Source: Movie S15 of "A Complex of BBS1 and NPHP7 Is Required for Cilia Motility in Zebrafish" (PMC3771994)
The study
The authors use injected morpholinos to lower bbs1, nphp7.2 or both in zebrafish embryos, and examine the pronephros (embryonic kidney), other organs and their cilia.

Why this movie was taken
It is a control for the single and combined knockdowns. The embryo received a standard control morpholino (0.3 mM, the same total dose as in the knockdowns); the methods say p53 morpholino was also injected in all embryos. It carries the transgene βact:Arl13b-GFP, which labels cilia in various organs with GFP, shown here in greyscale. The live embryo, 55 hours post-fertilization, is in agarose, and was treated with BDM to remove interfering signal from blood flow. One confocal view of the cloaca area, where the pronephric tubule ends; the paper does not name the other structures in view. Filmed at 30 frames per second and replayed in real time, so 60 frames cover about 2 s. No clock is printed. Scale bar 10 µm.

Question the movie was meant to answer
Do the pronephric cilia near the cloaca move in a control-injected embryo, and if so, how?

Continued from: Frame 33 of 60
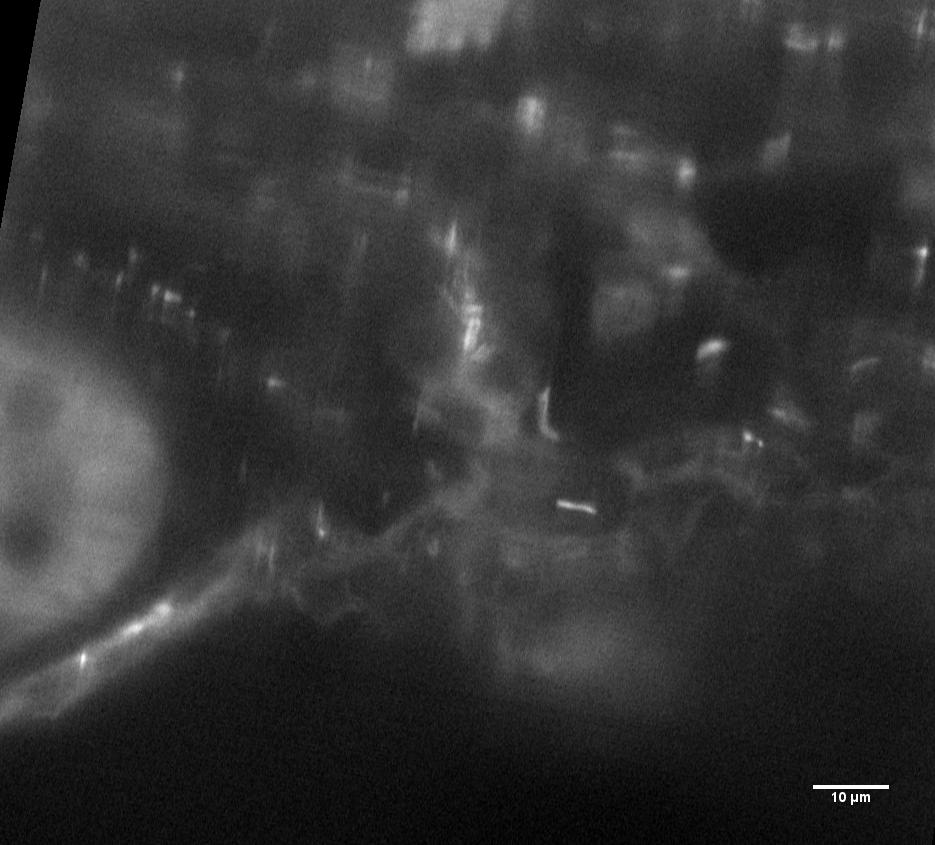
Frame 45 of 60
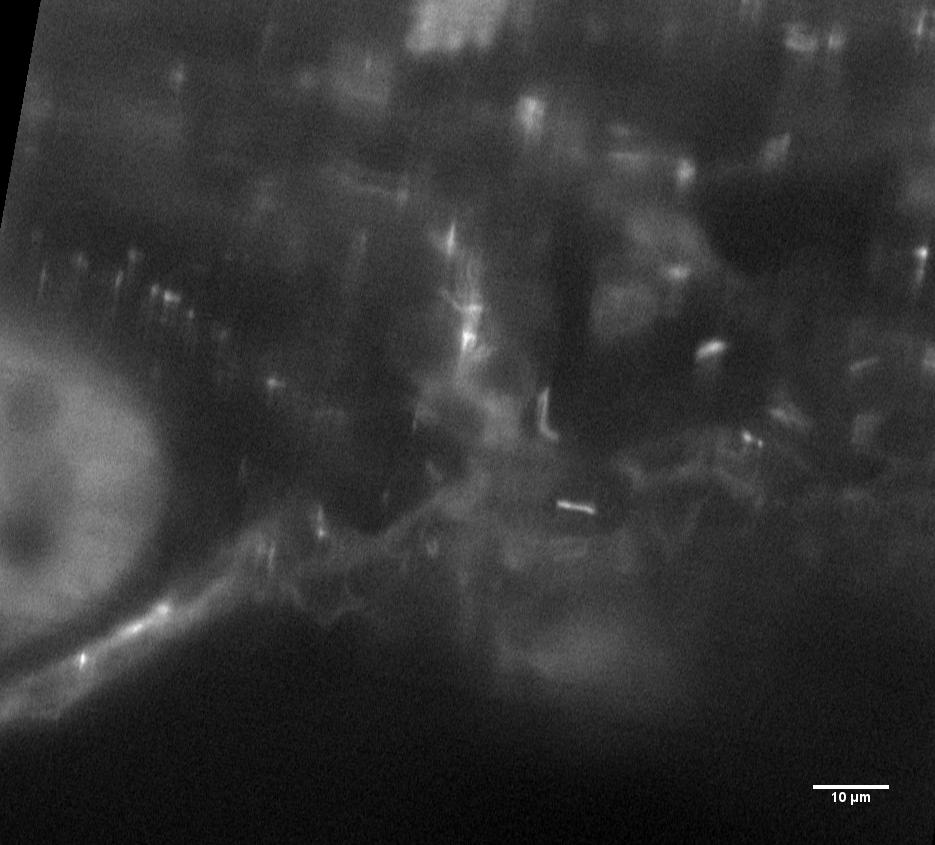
The column's cilia are still beating after another 400 ms, with the same sites occupied, none stalled and the band of cilia no wider, so the control's movement is sustained through three quarters of the recording.

The upper cilium keeps a steady three-frame spacing through this interval, reaching yolkward at frames 35, 38, 41 and 44, with a partial lean at 42 and a steep streak at 43 and 45. The short spacing at 30-32 was therefore an isolated irregularity. Its apparent rate, near 10 Hz, could equally be an alias of about 20 or 40 Hz. The lowest cilium is a dorsally angled fan at 42, a crosswise rod at 44 and a fan again at 45, between a two- and a three-frame repeat. The side cilium flattens gradually from 42 to 45. Such slow apparent drift could come from a beat near 30 Hz, almost matching the frame rate, or from a genuinely slower sweep.

Neighbours thus still appear to beat independently, while the rod and bent cilium outside stay still.

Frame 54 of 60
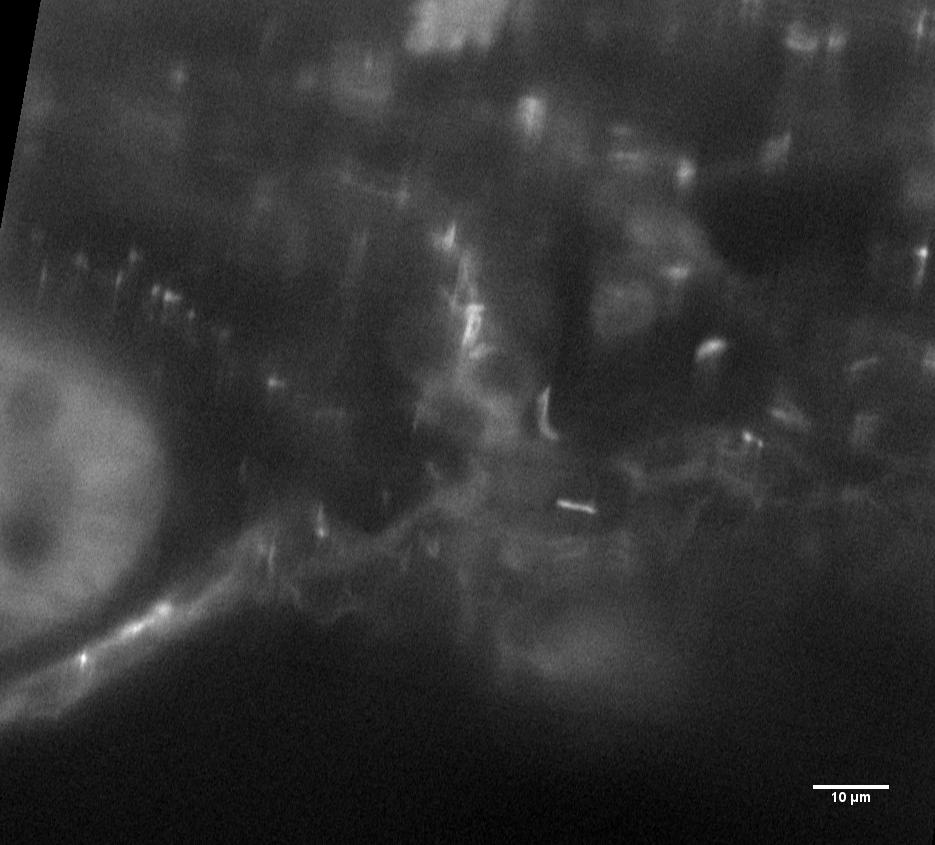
The column's cilia are still beating 300 ms later, now about 1.8 s into the recording, with the same sites occupied, none stalled and the band of cilia no wider. Their axonemes therefore keep working without pause, which is the control state against which loss of bbs1 or nphp7.2 can be judged.

The upper cilium reaches yolkward at frames 47, 50 and 53, keeping its three-frame spacing, and still leans that way at 54, so this swing is caught in two frames. A steady beat sampled at slowly changing points in its stroke would do this without any change in rate. The side cilium is bright at 51 and 52, then fades and steepens by 54, the reverse of its slow flattening at 42-45. It thus returns rather than drifting away, which fits a beat near 30 Hz or a slower sweep. The lowest cilium sharpens crosswise at 53 and blurs at 54, on its own timing.

The rod and bent cilium outside remain still.

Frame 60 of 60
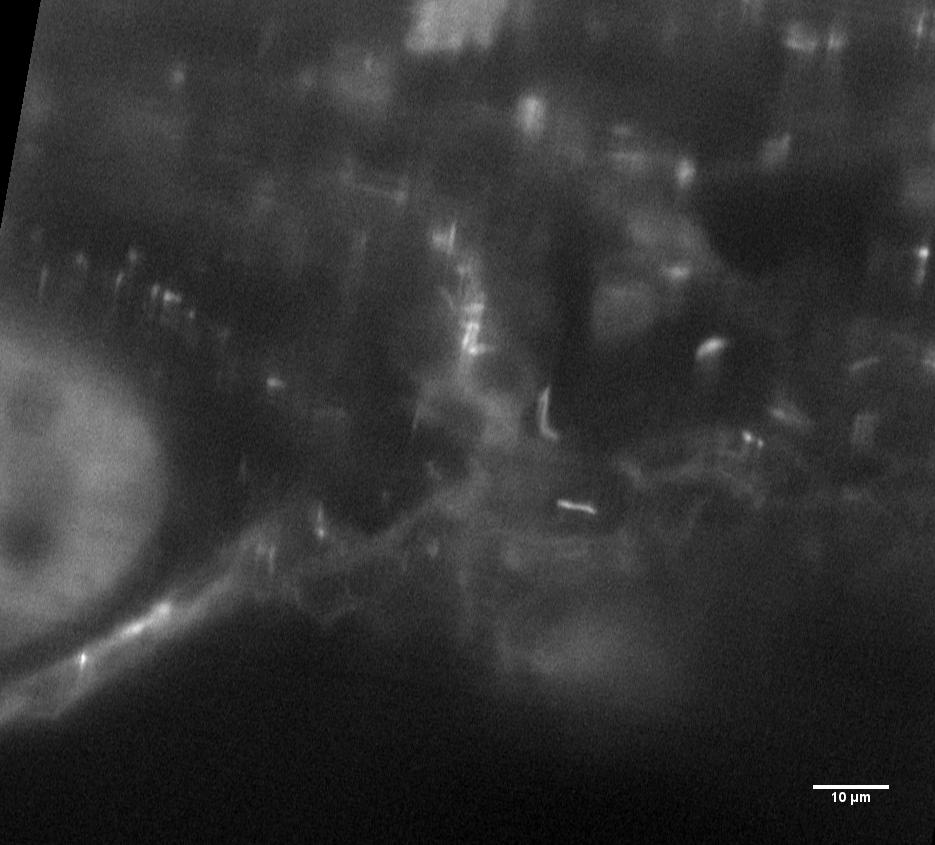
The column's cilia beat through to the last frame, so the control shows sustained ciliary movement near the cloaca for the full 2 s. The upper cilium leans yolkward at frame 57, is a steep streak at 58 and 59, and reaches yolkward again at 60, keeping its three-frame spacing. Over the whole movie it made about 20 such visits, one every 3.1 frames on average. A steady beat with that apparent period would account for most of the pattern, leaving a few uneven swings.

The lowest cilium is a blurred, dorsally angled fan at 58 and 59, then a sharp crosswise rod at 60, while the dorsal filament keeps changing its curve. Neighbours thus remain out of step, which best fits dynein-driven beating in each axoneme. The straight rod and bent cilium outside never moved. A short curved cilium farther caudal has slid about 0.5 µm and tilted about 10 degrees since the start, far too slowly for beating, so it is probably drifting passively.

The column continues rostrally into a line of faintly moving cilia dorsal to the yolk, as the distal pronephros should. The true beat frequency and any fluid flow remain unproven here.

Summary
The embryonic kidney drains through paired pronephric tubules that end at the cloaca. Their epithelial cells extend cilia into the lumen, and in other zebrafish work their beating helps move fluid toward the cloaca [PMC9844391].

In this control embryo, Arl13b-GFP marks a narrow column of cilia, about 19 µm long, behind the yolk extension. A line of fainter moving patches continues from it for roughly 55 µm rostrally, dorsal to the yolk. This is the course expected of the distal pronephros, and moving cilia follow the same course in another control embryo of the study. The column's cilia were already changing shape between the first two frames (0-33 ms) and continued to 1.97 s. The upper cilium repeatedly opened from a steep streak into a yolkward wedge (0, 0.10 and 0.20 s), about 20 times in all. The lowest swung between a crosswise rod and a blurred fan, and a side cilium flattened and steepened more slowly. The kymograph shows uninterrupted flicker within a band of constant extent, so beating did not pause and the ciliated zone neither shifted nor lengthened. The isolated straight rod and bent cilium outside, probably immotile primary cilia, held still, which rules out tissue drift; one short curved cilium farther caudal slid only about 0.5 µm. BDM acts on myosin rather than dynein, so active beating is the best explanation.

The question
The movie answers this partly. Cilia near the cloaca clearly move: frames 1-7 show repeated bending from fixed sites, frames 33 and 60 show the same cilia still changing, and the kymograph links them without a pause. How they move is less clear. The cilia swing back and forth, some probably through the focal plane, and neighbours are out of step. At 30 frames per second, true frequency, stroke direction and waveform cannot be recovered. The upper cilium's apparent rate of about 10 Hz could stand for 20 or 40 Hz, and the lowest one's 13 Hz for 17 or 43 Hz. That the column is pronephros is inferred from its position and its continuity with the line above the yolk; fluid flow and lumen width were not visible. One control embryo gives a baseline but says nothing about the knockdowns.

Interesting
1. Neighbouring cilia keep different apparent rhythms: about 9.9 Hz in the upper one, 11.5 Hz in the group's middle and 13.1 Hz in the lowest. Cilia locked to one frequency should share one apparent rate even when undersampled, so these probably beat at different true frequencies with little coupling. Confidence is moderate, because a cilium crossing the focal plane twice per stroke could seem to beat faster. Imaging at several hundred frames per second, with spectra for each cilium, would test this.

2. Moving cilia stop abruptly at the ventral end of the column; the kymograph stays steady over roughly the next 10 µm. In another control embryo of the study, a further moving patch follows after a gap of about 9 µm. The stop here may therefore mean sparse motile cilia near the opening, or a lumen leaving the plane. Confidence is low. Volume imaging with lumen and acetylated-tubulin labels would decide.

3. A sharply bent cilium beside the column kept its bend for 2 s. It may be a primary cilium held by surrounding tissue, or two cilia meeting end to end. I am confident it is still, but not why. A basal-body marker and a membrane label would separate these.

